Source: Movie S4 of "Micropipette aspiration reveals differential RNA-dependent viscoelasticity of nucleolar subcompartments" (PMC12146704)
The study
The authors isolate nuclei (germinal vesicles) from stage V-VI Xenopus laevis oocytes into mineral oil, insert a glass micropipette (opening about 1 to 2 µm) into the nucleus, and use suction or ejection pressure to deform single large nucleoli and probe the material properties of their subcompartments.

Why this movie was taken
To follow the shape of a nucleolus that has been drawn into the pipette and is then pushed out by ejection (negative) pressure. No RNase treatment is mentioned for this movie. Magenta is NPM1-RFP, marking the outer granular component (GC); green is FIB1-eGFP, marking the inner dense fibrillar component (DFC). Fluorescence is confocal, apparently overlaid with transmitted-light (DIC) images in which the pipette walls are visible; the pipette runs vertically with its opening at the lower end. The pipette glass can look slightly green from adsorbed FIB1-eGFP. Single panel. The printed clock is min:s, from -07:46 to 10:06; time 0 is when the nucleolus leaves the pipette. About 2 s per frame. Scale bar 5 µm.

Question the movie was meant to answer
What shapes do the green and magenta parts take inside the pipette and after leaving it, and how, if at all, do those shapes change with time?

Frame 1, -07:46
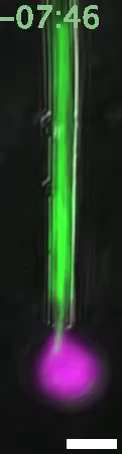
A *Xenopus* oocyte nucleolus is a membrane-less factory for ribosomes, built of nested condensates. rDNA is transcribed at the fibrillar centres. Fibrillarin (FIB1) and its partners process and modify nascent pre-rRNA in the surrounding dense fibrillar component (DFC), and pre-ribosomal particles then mature in the NPM1-rich granular component (GC), which normally encloses the DFC. The experiment imposes a shape and then lets it go. A simple liquid should round up under surface tension, at a speed set by its viscosity, whereas an elastic or gel-like network, perhaps held together by rRNA or rDNA, could recoil or keep the imposed shape.

Nearly eight minutes before release, the two compartments are already pulled largely apart. The DFC fills the pipette as a narrow column about 30 µm long within view, while most of the visible GC sits outside the mouth as a rounded bead roughly 6 µm across. That bead fits a fluid phase minimising its surface. A thin FIB1-containing strand runs from the column through the mouth into the bead, so the compartments remain connected. FIB1 adsorbed to the glass may add to the column's signal. The walls confine the DFC, so its elongation cannot yet distinguish a very viscous liquid from a gel or solid.

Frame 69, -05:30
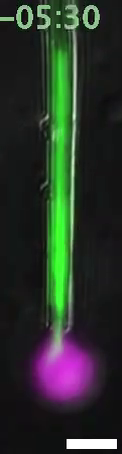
The DFC is being eased back toward the mouth, slowly and without losing its imposed shape. Its trailing end retreats about 2 to 3 µm down the pipette in just over two minutes, roughly 0.02 µm/s, while the lower end of the bright column advances only about 1 µm. The column may therefore be shortening slightly as well as sliding. The dimmer FIB1 signal behind it could be residue on the glass.

At the mouth, the FIB1 strand reaches further into the GC and becomes broader and slightly bent. It stays a distinct strand rather than rounding up or dispersing among the NPM1, which suggests that the DFC remains immiscible with the GC and resists relaxing on this timescale. The GC stays a rounded bead, drawn up toward the strand, as a fluid wetting it would.

Weak ejection pressure probably drives the movement, though elastic recoil or capillary pull from the GC could contribute. Most of the DFC is still confined by glass, so liquid and solid behaviour cannot yet be separated.

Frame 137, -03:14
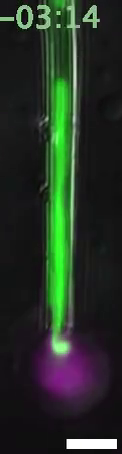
The DFC starts to leave the pipette, and its leading part folds instead of rounding up. For about 90 seconds the column creeps toward the mouth, its trailing end moving near 0.015 µm/s. It then speeds up to about 0.05 µm/s in the last 20 seconds or so, probably because ejection pressure rose or wall friction gave way. In that same final stretch, a bright FIB1 hook roughly 1.5 to 2 µm across appears at the GC's upper edge, while the DFC behind it keeps its narrow width.

A cohesive filament pushed against the GC could buckle this way. A very viscous thread can also coil, so the bend alone does not prove elasticity. The DFC still does not disperse into the NPM1 phase. The column now appears to slide with little length change, which weakens my earlier suggestion of shortening.

The GC stays rounded. Its fairly sudden NPM1 dimming more likely reflects a focus or imaging change than protein loss, and refocusing may also sharpen the hook.

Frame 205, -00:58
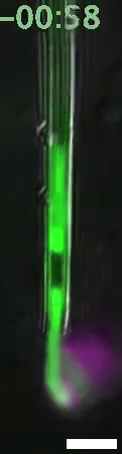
Ejection now dominates, and the DFC leaves the pipette as a thread that folds and lengthens instead of collecting into a drop. The column's trailing end creeps at about 0.05 to 0.07 µm/s until about -01:54, then jumps to roughly 0.22 µm/s, and at about -01:04 jumps again to about 0.5 µm/s. Two such abrupt steps suggest that the pressure was raised, with falling wall friction perhaps adding to it. The emerging hook first thickens into a compact knob, then opens from about -02:00 into a U-shaped fold. One limb stays sharp and narrow, reaching about 6 µm past the mouth, while the other dims, probably leaving focus. The knob was therefore probably a tight fold, not a rounding droplet. Keeping this shape unconfined for tens of seconds favours an elastic or extremely viscous DFC, though continuing extrusion could still maintain it.

The GC is pushed aside beside the mouth, and NPM1 lies between the fold's limbs, consistent with a fluid yielding around a stiffer thread.

A second FIB1 segment follows from deeper in the pipette. It closes on the first until about -02:00, narrowing the gap from about 6 to 3.7 µm, and then nearly keeps pace. The dim FIB1 signal behind the column looks similar before this segment arrives and after it has passed, as expected for residue on the glass, so the two are separate things.

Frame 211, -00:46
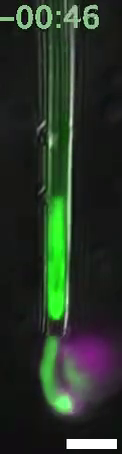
Ejection speeds up, and the first DFC segment clears the pipette at about -00:48. The following segment's trailing end accelerates from roughly 0.35 to nearly 0.6 µm/s. The two segments first travel together with a steady gap of about 3.5 µm, as if a plug of FIB1-poor fluid, perhaps nucleoplasm, separates them. Once the leading thread is out, its rear end nearly stops, and the gap halves as the second segment catches up.

The released thread bows into a C instead of driving its tip forward. Almost 5 µm of DFC passes into the fold while its lowest point advances less than 1 µm, so material probably feeds round the bend into the limb beside the GC. The brighter bend could be packed DFC or better focus. The thread stays narrow even with its rear out of the glass, but a few seconds cannot exclude slow viscous relaxation.

The second segment lengthens from about 11 to 12 µm and has a rounded front, so this DFC can deform, perhaps as the bore narrows. The GC remains a rounded body beside it.

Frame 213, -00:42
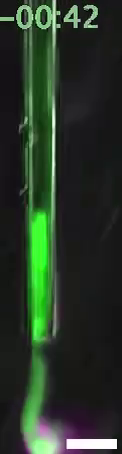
The released DFC is drawn out between the pipette mouth and the displaced GC, and it stays a continuous thread. Until -00:44 its C-shaped fold hardly moves. Within the next 2 seconds the bend travels about 4 µm away from the mouth, and the NPM1-rich GC swings from beside the mouth to beyond the bend, largely out of view. The thread's rear stays near the opening, so the near limb lengthens from about 7 to 10 µm and straightens into a shallow S. It does not clearly thin or bead, so much of the length may come from unfolding of the other limb rather than stretch. What drives this is not shown. The fluid between the two segments leaves the pipette in the same step and could push the thread and GC away; the bent thread could also spring open, and a sideways shift of the pipette points to operator movement.

The second segment closes the gap and stalls at the mouth, its trailing end slowing from about 0.5 to 0.2 µm/s as its leading part narrows, as expected for stiff or viscous DFC squeezing through an opening. A faint FIB1 bridge now reaches the thread, possibly tethering the two. With the thread still being displaced, this shape is not yet free relaxation.

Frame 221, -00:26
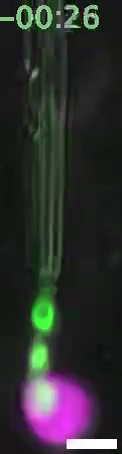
The second DFC segment is now being extruded, and its front gathers into a swollen knob instead of continuing as a thread. Relative to the mouth, its trailing end advances about 0.4 µm/s until -00:32; almost 8 µm of it is still inside the pipette at -00:30, just before it blurs from view. The emerging knob, about 1.5 µm across, lies beyond a dimmer neck. By -00:26 it is a ring roughly 2 by 3 µm with a FIB1-poor centre. That centre could be a tight loop like the earlier folded knob, a shell around trapped fluid, or a fibrillar centre, since unstretched DFCs from these oocytes contain round FIB1-poor cavities of about 1 µm. The pocket alone therefore does not say whether the knob is rounding.

The knob, thread and GC stay lined up as the pipette shifts, consistent with a tether. The older thread then appears as separate bright lengths. Beading by surface tension is possible, but focus changes after -00:32, so breakage is unproven, as is complete ejection of the column lost from view.

The GC is a smooth sphere about 6.5 µm across, with FIB1 still a distinct patch at its near side. Its recovered NPM1 signal supports focus, not protein loss, as the cause of the earlier dimming.

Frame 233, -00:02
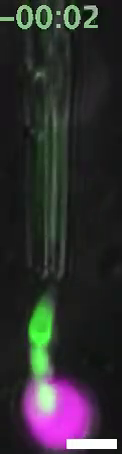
The DFC is almost free of the pipette, held only by a faint FIB1 tail that tapers from the knob's rear toward the mouth. The tail first shows as the knob moves clear within about 4 seconds. When the pipette walls sharpen briefly at -00:20, no DFC column remains behind the mouth, so the second segment has probably come out. A segment about 12 µm long has thus packed into a knob about 4 µm long, by folding or by flow. FIB1 brightens again far up the bore, so some may remain there. The assembly then nearly stalls, and the knob's rear becomes more tapered, as if the tail still resists release.

The DFC does not round into one drop. The knob keeps a FIB1-poor centre and ends elongated, roughly 2 by 4 µm, while the GC stays near-spherical. Such a shape fits a gel-like or very viscous DFC, but 24 seconds under tension is not free relaxation.

The gap to the next DFC piece closes by about -00:16, weakening my earlier suggestion of beading or breakage; a bridge out of focus, or re-contact, fits better. When focus briefly sharpens the GC's rim at -00:14, the FIB1 patch nearly vanishes, so this DFC probably sits at the GC's surface or at another depth, not at its centre.

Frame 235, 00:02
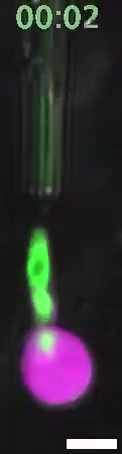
The DFC has now come free of the pipette, apparently by being pulled off, which starts the test of unconfined relaxation. In the single step to 00:00 the mouth moves about 3 µm farther from the GC, and the DFC between knob's rear and GC lengthens by roughly 2 µm. The faint FIB1 tail is then no longer visible, and about 3 µm of clear space separates the DFC from the mouth. The last attachment probably stretched the assembly before slipping out or breaking. The gap grows only about 0.5 µm more by 00:02.

The DFC neither snaps back nor rounds up. Its rear turns from a taper into a blunter end, while the knob is now elongated to about 2 by 6 µm, joined to the next piece at a waist. Sharper focus may exaggerate the lengthening, but the greater distance from knob to GC supports a real stretch. The FIB1-poor centre survives detachment, as a loop, a shell or a fibrillar centre would. A thin NPM1 fringe beside the lower DFC may be GC wetting its surface.

The GC stays nearly round and attached. Two seconds without visible recoil argues against large, fast elastic recovery, but cannot yet separate a gel from a very viscous liquid.

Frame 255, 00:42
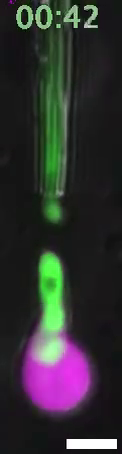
The freed DFC now relaxes, but slowly. From its rear tip to the far side of the GC, the assembly shortens by about 1.5 µm over 40 seconds, near 0.036 µm/s, while the GC itself barely moves. The shortening is gradual, without a snap. The DFC's rear end becomes blunter, its waist partly fills in and its FIB1-poor pocket looks rounder, yet it remains a rod about 2 µm wide. This fits surface tension working against a very viscous or viscoelastic DFC. Because the DFC was stretched by about 2 µm as it came off the pipette, slow elastic recovery could account for some or even most of this early shortening. The dimming from about 00:06 to 00:26 is focus drift.

NPM1 now forms a shoulder around the DFC's lower end, where the FIB1 patch is broader. The GC is probably wetting the DFC and drawing it back by capillarity, toward the normal nested arrangement, though the changed focus may exaggerate this.

A FIB1 bead, faint at first and clear by 00:36, sits at the pipette mouth. It is probably a remnant of the broken tail or residual DFC coming into focus. FIB1 in the bore behind it brightens too, so some DFC may have stayed in the pipette.

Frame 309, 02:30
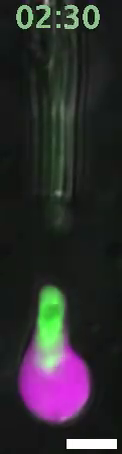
The DFC keeps shortening while the GC spreads up its sides, so the compartments are slowly moving back toward their nested arrangement. The FIB1 rod shortens from about 11 to 8.5 µm and its waist fills in, leaving a blunt cylinder of nearly constant width, about 2.5 µm. The whole assembly loses about 2.5 µm in 108 seconds. It holds its earlier rate, near 0.035 µm/s, until about 01:30 and then slows to about half of that. Capillarity pulling on a very viscous or viscoelastic DFC would do this; slow elastic recovery could still contribute.

The GC changes from a near-sphere to a pear, with NPM1 forming a tapering collar around the rod's base. This strengthens the case for wetting: the fluid GC adapts its shape to a DFC that resists rounding. Less of the rod stays exposed because it shortens and is covered, while its inner end barely penetrates deeper.

The FIB1-poor pocket persists through focus changes. When the pipette is sharpest, from about 00:48 to 00:54, the bore behind the bead glows with FIB1 well above the faint residue seen once the column had passed, so some DFC probably remained inside. The bead then fades together with the pipette's FIB1 signal, so focus is likelier than dissolution.

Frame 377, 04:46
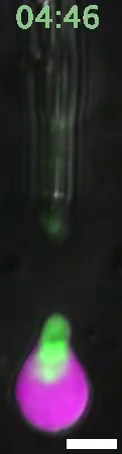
The DFC keeps fattening as it shortens, which is slow viscous flow rather than simple sinking into the GC. The FIB1 rod goes from about 8.5 to 6.5 µm long and widens from about 2.5 to nearly 3 µm. Most of the loss comes from the stretch between the FIB1-poor pocket and the inner end, where NPM1 collars the rod; the exposed cap changes little. Its inner end still sinks no deeper into the GC.

The assembly loses about 1 µm by 03:16, then only 0.8 µm over the next 90 seconds. Such slowing fits capillary driving that weakens as the shape becomes compact, though a viscoelastic network nearing its limit would also slow.

The GC goes from pear to teardrop, its shoulders rising smoothly along the rod, as a fluid wetting a stiffer body would. The pocket persists, though focus blurs it, and the cap leans at the end. FIB1 brightens again in the bead at the mouth, supporting a persistent remnant there.

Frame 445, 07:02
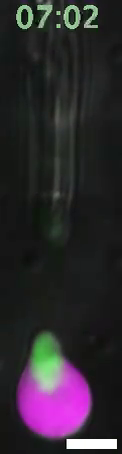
The DFC is still relaxing toward a compact body, but very slowly, and the nested nucleolus has not been restored after seven minutes. The whole assembly shortens by about 1.2 µm in 136 seconds, near 0.009 µm/s, slightly slower than before. The FIB1 rod goes from about 6.5 to 6 µm long and stays somewhat over 3 µm wide, an aspect ratio just under 2. Weak capillary driving on a highly viscous DFC fits, but a viscoelastic network nearing a residual shape fits as well.

Most of the loss now comes from the exposed cap, which goes from about 4.4 to 3.2 µm, as the NPM1 collar stays wrapped around the rod's base. The inner end advances little, if at all. From about 06:16 the rod sits off the GC's axis, making the teardrop lopsided. The GC probably adjusts its contour around a DFC that tilts or slips, without engulfing it.

The FIB1-poor pocket is distinct at 05:08 but then blurs with the dimming cap, so focus could hide it; closure cannot be claimed.

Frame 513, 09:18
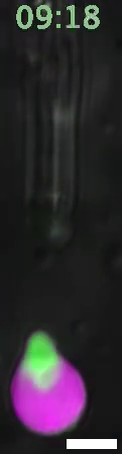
The nucleolus has almost stopped relaxing, and its DFC is still only partly nested. The assembly shortens by about 0.5 µm, mostly before 08:32, then shows no clear further change. Even averaged over the interval, that is about 0.004 µm/s, slower than before.

The DFC stays about 6 µm long but broadens where it enters the GC, from roughly 3 to 3.5 µm, while the exposed cap stays narrower. The rod thus becomes a wedge that tapers into the NPM1 phase. GC wetting probably pulls outward on the DFC along their shared edge, although tilt or focus could exaggerate the widening. The inner end penetrates no deeper, and the GC remains a lopsided teardrop around it.

Such a long-lived non-spherical DFC fits a viscoelastic network near a residual shape, but extremely viscous flow remains possible. The overlapping FIB1 and NPM1 signals need not mean mixing, since GC may lie above or below the DFC. A dimmer cap centre at 08:32 hints that the FIB1-poor pocket persists.

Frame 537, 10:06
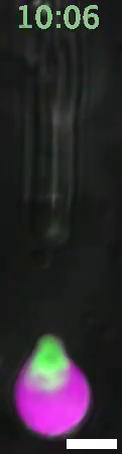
The nucleolus ends the movie nearly stationary, with its DFC still protruding from the GC ten minutes after release. Its overall length stays near 10 µm, and any further shortening, at most about 0.3 µm, is within frame-to-frame variation. The FIB1 body is still becoming slightly stubbier, its aspect ratio drifting from about 1.6 to 1.45, so relaxation has probably not fully stopped. The clearest change is that the DFC cap moves from about 0.9 to 0.3–0.4 µm off the GC's axis, mostly by 09:34, making the teardrop more symmetrical. The DFC probably tilts or rotates as a unit while the fluid GC adjusts around it.

The DFC's inner end alternates between pointed and blunt without going deeper, so the wedge I described at 09:18 was probably partly tilt or focus. The dimmer cap centre may be the old pocket, but overlap with NPM1 around it makes that uncertain.

Overall, the GC rounds and wets like a liquid, whereas the DFC rounds only slowly over minutes. A viscoelastic network, perhaps held by rRNA or rDNA, and an extremely viscous fluid would both look like this over ten minutes.

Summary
The nucleolus is built of nested condensates: the FIB1-rich DFC, where pre-rRNA is processed, normally lies inside the NPM1-rich GC. Here suction has largely pulled them apart. At -07:46 the DFC fills the pipette as a narrow column, linked by a thin strand to a rounded GC bead outside. Ejection first slides the column slowly, then speeds up in steps at about -01:54 and -01:04. The emerging DFC folds, bows into a C (-00:46) and forms a knob with a FIB1-poor centre, while the GC is pushed aside and stays rounded. A faint tail holds the DFC until about 00:00, when the pipette moves away, the DFC stretches by about 2 µm and comes free without a large, fast recoil. Over ten minutes the DFC shortens from a rod of about 11 µm to under 6 µm and thickens, while the GC spreads up its sides to form a teardrop. Relaxation slows from about 0.036 to 0.005 µm/s or less and is nearly over by 10:06, with the DFC still protruding. The DFC resists rounding; the GC flows and wets.

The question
The movie answers the shape question clearly, but the material question only partly. Inside the pipette the DFC is a long column, with most visible GC a bead outside (-07:46). Ejected DFC is a folded thread (-00:46), then a knobbed rod (-00:02). After release it becomes a short, blunt rod (04:46), then a stubby cone still protruding from the GC (10:06). Its aspect ratio falls from about 5 at 00:40 to 1.5. The GC goes from near-sphere to pear to teardrop. Most change occurs in the first five minutes; the overall length decays with a time constant of roughly 4 minutes. Companion movies sharpen the contrast: a GC finger ejected from a pipette mostly merges back within about a minute (S3), and RNase-treated DFC rounds into a bead at the mouth within seconds (S8), so RNA probably slows the DFC. In other cells, entangled nascent rRNA has been proposed to make the nucleolus viscoelastic (PMC11089468). Untreated DFCs nevertheless fuse and round over tens of minutes (S6), so a very slow viscoelastic fluid fits at least as well as a permanent solid. The stretch at release, focus drift and a single nucleolus limit that conclusion.

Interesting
1. The GC climbs the DFC's sides but does not engulf it, and the inner end barely sinks deeper. Slow DFC flow may delay nesting, or partial wetting may be a balance of interfacial tensions. Incomplete nesting is well supported; its cause is not. Imaging this same geometry for hours, with and without RNase, would help separate these.

2. A FIB1-poor pocket about 1 µm across appears in the ejected knob by -00:26, survives release and lasts at least to 05:08. Undeformed DFCs in companion movies contain round FIB1-poor cavities of the same size, so a fibrillar centre is a strong candidate; a folded loop or trapped nucleoplasm or GC remains possible. I am confident it exists but unsure what it is. Z-stacks with a Pol I or UBF marker and an inert dextran could tell.

3. FIB1 strands bridge separated material: a faint link near -00:42, then the tapering tail, which may have carried enough force to stretch the assembly before release. They could be rDNA or rRNA tethers, or simply drawn-out viscous DFC. My confidence in a nucleic-acid tether is low. DNA and RNA stains, with DNase or RNase treatment before ejection, would test it.

